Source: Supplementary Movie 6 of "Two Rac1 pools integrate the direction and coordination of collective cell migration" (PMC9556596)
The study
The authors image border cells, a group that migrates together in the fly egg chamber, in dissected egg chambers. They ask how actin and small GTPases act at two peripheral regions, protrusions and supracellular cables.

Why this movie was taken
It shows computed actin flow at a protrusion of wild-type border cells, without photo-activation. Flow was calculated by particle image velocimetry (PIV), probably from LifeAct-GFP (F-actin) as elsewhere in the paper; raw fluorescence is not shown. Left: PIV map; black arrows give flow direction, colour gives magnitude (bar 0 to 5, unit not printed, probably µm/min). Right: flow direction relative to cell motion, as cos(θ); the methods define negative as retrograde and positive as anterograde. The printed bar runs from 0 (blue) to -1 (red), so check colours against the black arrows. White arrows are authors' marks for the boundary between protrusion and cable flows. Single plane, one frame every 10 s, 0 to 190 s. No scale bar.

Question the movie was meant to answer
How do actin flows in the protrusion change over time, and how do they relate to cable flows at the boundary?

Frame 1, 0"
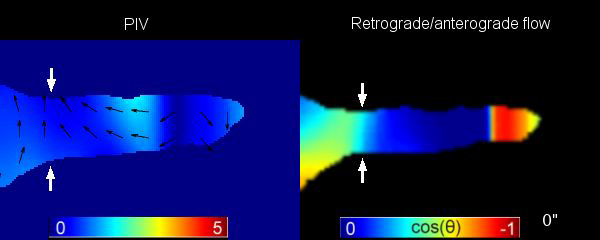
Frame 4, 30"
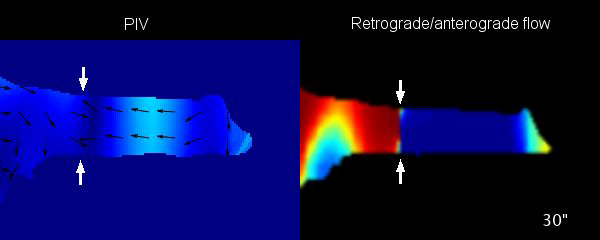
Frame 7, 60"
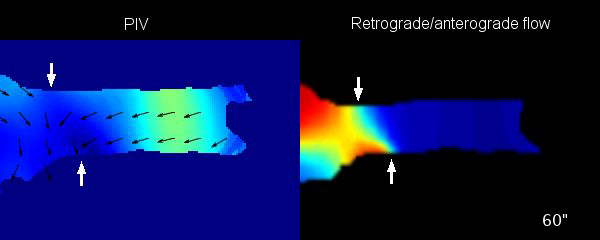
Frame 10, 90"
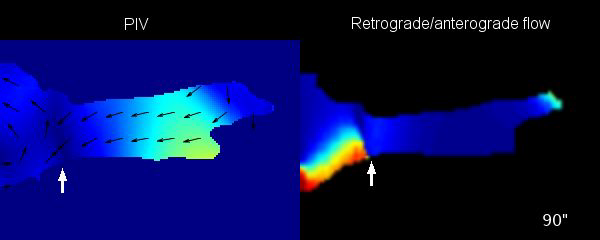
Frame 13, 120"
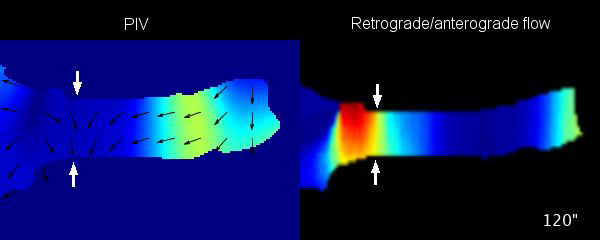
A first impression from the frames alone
Basal (probable cable) flow direction rotates in one sense through nearly two turns, about 100 s per turn. Seen: actin just behind the boundary runs across the axis toward the flank that alone keeps its mark at 160" (flank A) at 0-10". It is forward at 20-40", then crosses toward the opposite flank (B) by 60-70", and is mostly rearward by 90". The order then repeats: toward A at 100", forward and toward A at 110", forward and toward B at 120", toward B at 130-140", oblique rearward at 150-160", rearward at 170-180". The notes treat these as separate switches, but the order looks cyclic, and head-on convergence returns about 90 s apart. Inference: two out-of-phase contractions (along the axis and across it), or a contraction travelling around the cable, would make the local flow vector rotate. Pulsed actomyosin is established in other Drosophila tissues; a rotating flow vector is not described in the background. Caution: there are fewer than two full turns, basal speeds are often near zero, and the vector grid is coarse. Transient patches at 10" and 20" do not fit cleanly.

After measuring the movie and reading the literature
Apparent two-turn rotation of actin flow is fragile
At the base of one fly border-cell protrusion the computed actin-flow arrow seems to turn nearly twice in one direction, but only at one of six grid points measured, and at speeds too low to fix the number of turns; much of its later sideways part follows the protrusion itself moving sideways.

Border cells extend a front protrusion in which actin flows rearward; behind it lies the contractile cable of the group. The first reader saw flow just behind the boundary rotate almost twice in one sense and suggested a contraction travelling around the cable. The tests that would decide the cause, subtraction of cell or stage motion and myosin imaging, cannot be run here: the movie shows only computed flow.

The description is fair at 1 of 6 grid sites. At x≈68 px the angle unwraps to -1.8 turns. But this site is on the protrusion side of one boundary mark at 60-90 s, so part of its 'rearward' phase is ordinary retrograde flow, and one step of 150° has uncertain sense. The other five sites give +0.22, -0.77, +0.11, +0.28 and +0.28.

The count is fragile. Speeds fall to about 0.1 µm/min. Noise of that size keeps x68 within half a turn of its raw value in 46% of runs, and some small axial offsets remove a turn; others leave x68 unchanged or raise x43 to about -1.8. The method smooths vectors over one frame in time and 1.2 µm in space. Noise smoothed that way reaches 1.75 turns at one site in 5.6% of runs, but a smoother null in only 1% or less, so chance alone is not a full answer. The authors also report similar flows at 2 s and 10 s.

More stable is an alternation: the transverse component moves almost in unison across the base, toward flank A near 0 and 100 s and toward B near 60-80 and 150 s. Its integral follows the sideways position of the outline (r = 0.95-0.98), mostly because of the late movement toward flank B after 120 s. I infer that this late swing is sway or lab-frame movement. The early swing is not settled: step-by-step correlation is 0.85 at x93, 0.34 at x68 and -0.06 at x43.

Evidence against my reading: with each site's mean removed, 4 of 4 sites circle about once in the same sense, and one of 11 sites in Movie 1 reached +1.5 turns. Its neighbours gave +0.08 and -0.03, and the other sites had mixed sense. The nearest opened work is the source, which reports convergence and separation at this boundary; travelling waves around mouse blastomeres are a more distant parallel. Several source figures and supplementary images stay unopened.

I judge the two-turn rotation mainly a product of site choice, low speed, smoothing and sway in this one protrusion; one turn of real circling is not excluded.

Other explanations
1. Smoothed low-speed random vectors plus site selection (about 20% as the whole story). For: noise smoothed with the paper's kernel reaches |1.75| turns in 5.6% of single sites, 16% if any of three independent sites counts; its autocorrelations (lag 1 0.70, lag 3 0.00) resemble x68 (0.81, 0.00). Against: a smoother null (sigma 1.5) gives 1.0% and 3.1%, sigma 2 gives 0.3% and 0.8%; the observed lag-1 value lies between sigma 1 and 1.5; transverse flow is spatially coherent.

2. Alternating or travelling actomyosin contraction around the cable (about 10%). For: transverse peaks about 90-100 s apart, mean-subtracted circling at 4 of 4 sites, one Movie 1 site at +1.5 turns, pulsed cable myosin in the paper. Against: no myosin here; raw winding not shared by neighbours; mixed senses in Movie 1. Untested.

3. Stage or egg-chamber drift alone (about 5%). For: neck and transverse flow move together late. Against: axial flow differs between sites (x18-x68 r = 0.61). Drift as a part cannot be separated from sway.

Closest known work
PMC9556596 (source; relevant passages opened, nearest): same convergence and separation of protrusion and cable flows, and pulsed cable myosin; no rotation or angle time course in the parts read.
PMC8982894 (opened, selected passages): periodic cortical contraction waves travel around mouse blastomeres, studied by PIV and Fourier analysis at 5 s; same kind of idea as a travelling contraction, but many embryos, another cell type.
PMC4759631, PMC5865161 (abstracts only): basal myosin oscillation in Drosophila follicle cells; no rotating flow vector in the abstracts.
PMC12148041 (abstract only): actomyosin waves in fly fat body cells, travelling to the rear.
What is left as new: at most one turn of a mean-subtracted vector in one protrusion, cause untested.

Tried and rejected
Arrow sign from head thickness with a strict darkness threshold missed most basal arrows; replaced by local contrast plus grid-tail sign. The cos panel decodes as jet with blue = -1: retrograde arrows read -0.98, forward ones +0.7 to +1, so the printed 0 to -1 labels mislead. No duplicate frames. Mask centreline near x20 and x45 too ragged for velocity. Tip-column arrows not extracted, not used. A claim that the whole transverse flow is bodily sway was dropped: step-by-step correlation fails at x43 and is weak at x68. Mean-subtracted winding in Movie 1 was also mixed (-1.18 to +2.01).

